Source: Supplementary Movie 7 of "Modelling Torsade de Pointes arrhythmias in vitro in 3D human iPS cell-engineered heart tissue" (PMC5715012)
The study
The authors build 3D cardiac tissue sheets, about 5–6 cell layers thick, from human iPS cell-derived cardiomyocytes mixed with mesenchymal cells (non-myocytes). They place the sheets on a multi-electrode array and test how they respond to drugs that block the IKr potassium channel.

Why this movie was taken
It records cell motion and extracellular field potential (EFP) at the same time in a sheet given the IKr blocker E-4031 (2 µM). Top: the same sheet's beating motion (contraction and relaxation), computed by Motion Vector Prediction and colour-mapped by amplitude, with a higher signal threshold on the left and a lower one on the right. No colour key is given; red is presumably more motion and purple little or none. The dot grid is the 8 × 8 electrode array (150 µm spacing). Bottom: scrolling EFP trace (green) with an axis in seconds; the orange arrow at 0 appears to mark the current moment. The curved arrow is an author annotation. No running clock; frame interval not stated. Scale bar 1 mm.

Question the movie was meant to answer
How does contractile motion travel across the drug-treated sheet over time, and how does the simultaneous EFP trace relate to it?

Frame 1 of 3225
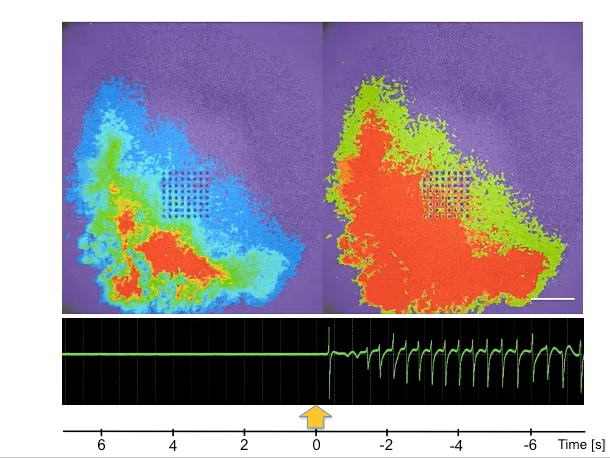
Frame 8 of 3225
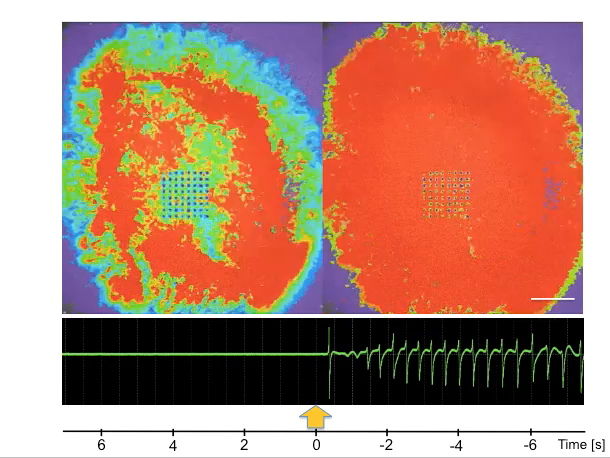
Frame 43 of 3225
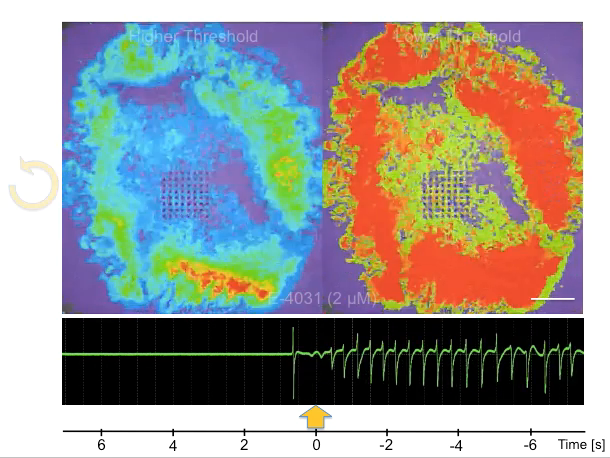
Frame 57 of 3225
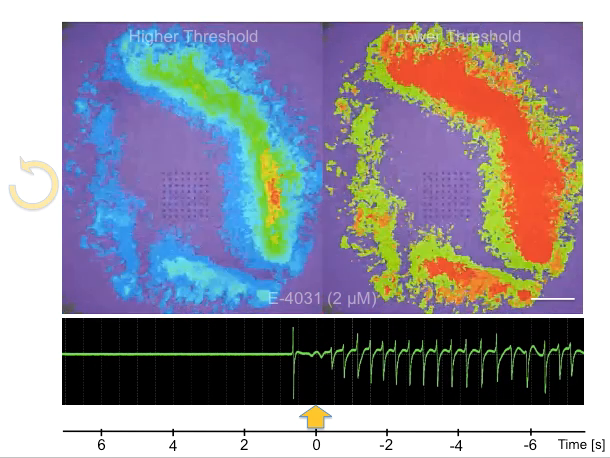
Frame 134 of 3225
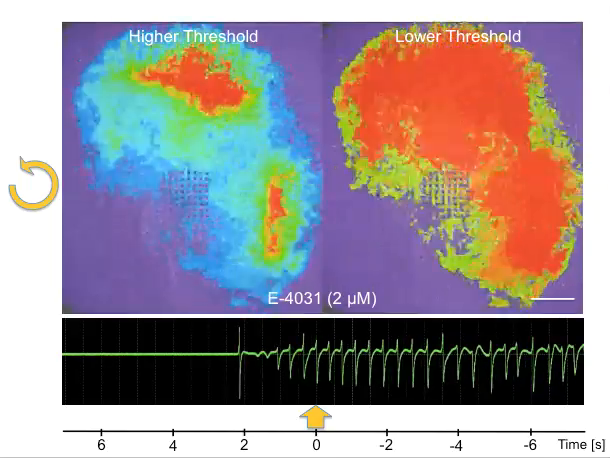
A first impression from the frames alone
The muscle that leads the opening beat is then the longest-silent part of the sheet. Frames show the first movement on the lower side, strongest in the lower quadrant beside the weaker flank. That quadrant then barely moves at frames 57, 93 and 134, and much of it is still quiet at frames 185 and 277. In the broad beats of frames 1415-1422 and 3095-3102 it is the last tissue recruited. Tissue excited first would ordinarily recover first. Its silence could mean that IKr block prolonged its action potential more than its neighbours', making it the site of one-way block that let the wave turn and re-enter. Alternatives are muscle held shortened, poor displacement of attached tissue, or an opening beat that entered from outside the view. The focus-turned-block reading is inference.

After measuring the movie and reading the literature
First-moving corner then goes quiet for seconds
In one drug-treated sheet of human heart muscle, the lower-left corner is the earliest tissue seen moving in the opening beat, then shows almost no motion for over a second and only weak motion for about two more while the opposite side beats fast; the movie cannot say whether it was electrically blocked or moving too little to see.

Three tests the interpretation needs could not be run: regional voltage, calcium, and the 64 electrode traces are not in the files. My test for rhythmic following in the quiet corner had no power. The pattern repeats in full in 0 of 3 other onsets. What follows is one onset in one sheet.

The sheet begins already contracting. In frame 1 motion is strongest in the lower left (sector score 0.67, floor 0.10), intermediate on the left flank and absent in the upper right; within 0.1 s the whole sheet moves. With the beat under way and the lower edge cropped, this is the earliest tissue in view, not a proven pacemaker.

About 0.8 s later the upper right moves again and keeps going, while the lower-left core fades. In 14 of 14 samples from frame 79 to 157, about 1.3 s, under a tenth of its pixels pass even the low threshold; activity stays weak and intermittent to about frame 300. The right flank is never that quiet. The observation holds with corrections: bottom-centre muscle resumes earlier, the core is partly active by frames 175-277, and it is clearly last in 3 of 6 later broad beats (727, 1417, 3097); the silence itself follows only 1 of 7 broad beats.

A longer action potential might be expected to hold contraction longer. Instead the corner's dip between contraction and relaxation comes at frames 19-25, the upper right's at 31, and the second peaks coincide; this is one beat at 0.1 s resolution. Against my reading, the corner's motion decays slowly to frame 79, compatible with late recovery. The quiet spans over three EFP cycles of about 0.39 s; published field potential duration is 482 ms at 100 nM and unavailable at 2 uM. Motion silence is also not electrical silence: over the electrodes motion is near floor in 8 of 8 samples from frame 79 to 121 although the EFP deflects, with an unstated channel, possible far-field pickup and loose synchrony.

A plainer account is distance from the fast source. It is not proven: leading and distance are confounded (0.80), and their partial correlations with stillness are equal (0.26 and 0.27). In Movie 6 the leading side keeps beating and the late side goes quiet; Movie 5 does not show it; Movie 10 shows an early corner going quiet along with most of the sheet.

The source text, Fig. 3 and Supplementary Fig. 9 do not mention this onset. The nearest other paper opened, PMC7511828, separates motion from excitation in such sheets. I judge the event real but single, its mechanism undetermined.

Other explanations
(1) Focus turned block by locally prolonged action potential (reader), about 20%. FOR: NE moves again at frame 49 while SW declines slowly to floor by 79-85; residual 0.26 after distance; Movie 10 partial resemblance. AGAINST: in the opening beat the SW/S dip (19-25) precedes the NE dip (31) and second peaks coincide (31-37), so no longer mechanical hold is visible, though at 0.1 s resolution in one beat and with SW starting about 0.1 s earlier; the quiet spans over 3 EFP cycles of about 0.39 s; published FPD is 482 ms at 100 nM and not available at 2 uM; 0 of 3 full repeats. (2) Excited but moving below display threshold, included in the main account. FOR: over the electrodes 1-18% of pixels move in 8 of 8 samples from 79 to 121, yet the EFP deflects every 0.3-0.4 s; hiPSC monolayers are reported to weaken at high rate (cited in PMC7511828). AGAINST: electrodes are not the corner, channel not stated, far-field pickup possible, synchrony only to about 0.5 s, and early deflections are small. (3) Sustained depolarisation without firing, about 15%; untested. (4) Held shortened or poor displacement, about 10%: the relaxation peak is present and the corner moves strongly in later beats, but the slow tail to frame 79 is not excluded as late relaxation. (5) Display or splice artefact, about 5%: both threshold panels agree, but thresholds hide small motion.

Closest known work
Nearest opened: PMC7511828 (passages): field potential and motion vectors recorded together in hiPSC sheets; motion waves need not match electrical propagation, negative force-frequency cited; no IKr-block arrhythmia onset. Source PMC5715012 (opened): same movie and re-entry, but not this corner. What is left as new is only a description: one onset in which the first-moving region in view is the last to resume. Not opened, search abstracts only: PMC12048301 (origin of triggers relative to local repolarisation heterogeneity in pig ventricle, voltage mapped), PMC10948600 (TdP review, triggered activity), PMC7889062 (E-4031 depolarises and prolongs hiPSC myocytes, rival 3).

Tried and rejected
Periodicity test for one-to-one following in the corner: 3.1 Hz peak in frames 163-283 (p about 0.03, uncorrected), absent in overlapping longer windows; the same test missed rhythm in the visibly beating right flank and electrode area in that window (p 0.08-0.5), so it has no power at 10 samples/s and I draw nothing from it. The first block recruitment map was contaminated by residual motion at frame 49 and was restarted at frame 79. EFP spike detection failed in checks and was repaired; its depths are in pixels and two small picks may be noise. Recurrence test: 0.8-2.5 s after six later broad beats the core had 0% quiet samples (below 0.2 active), against 88% after the opening beat; the rotor was already running in those, so they are not matched controls, but the silence did not recur.

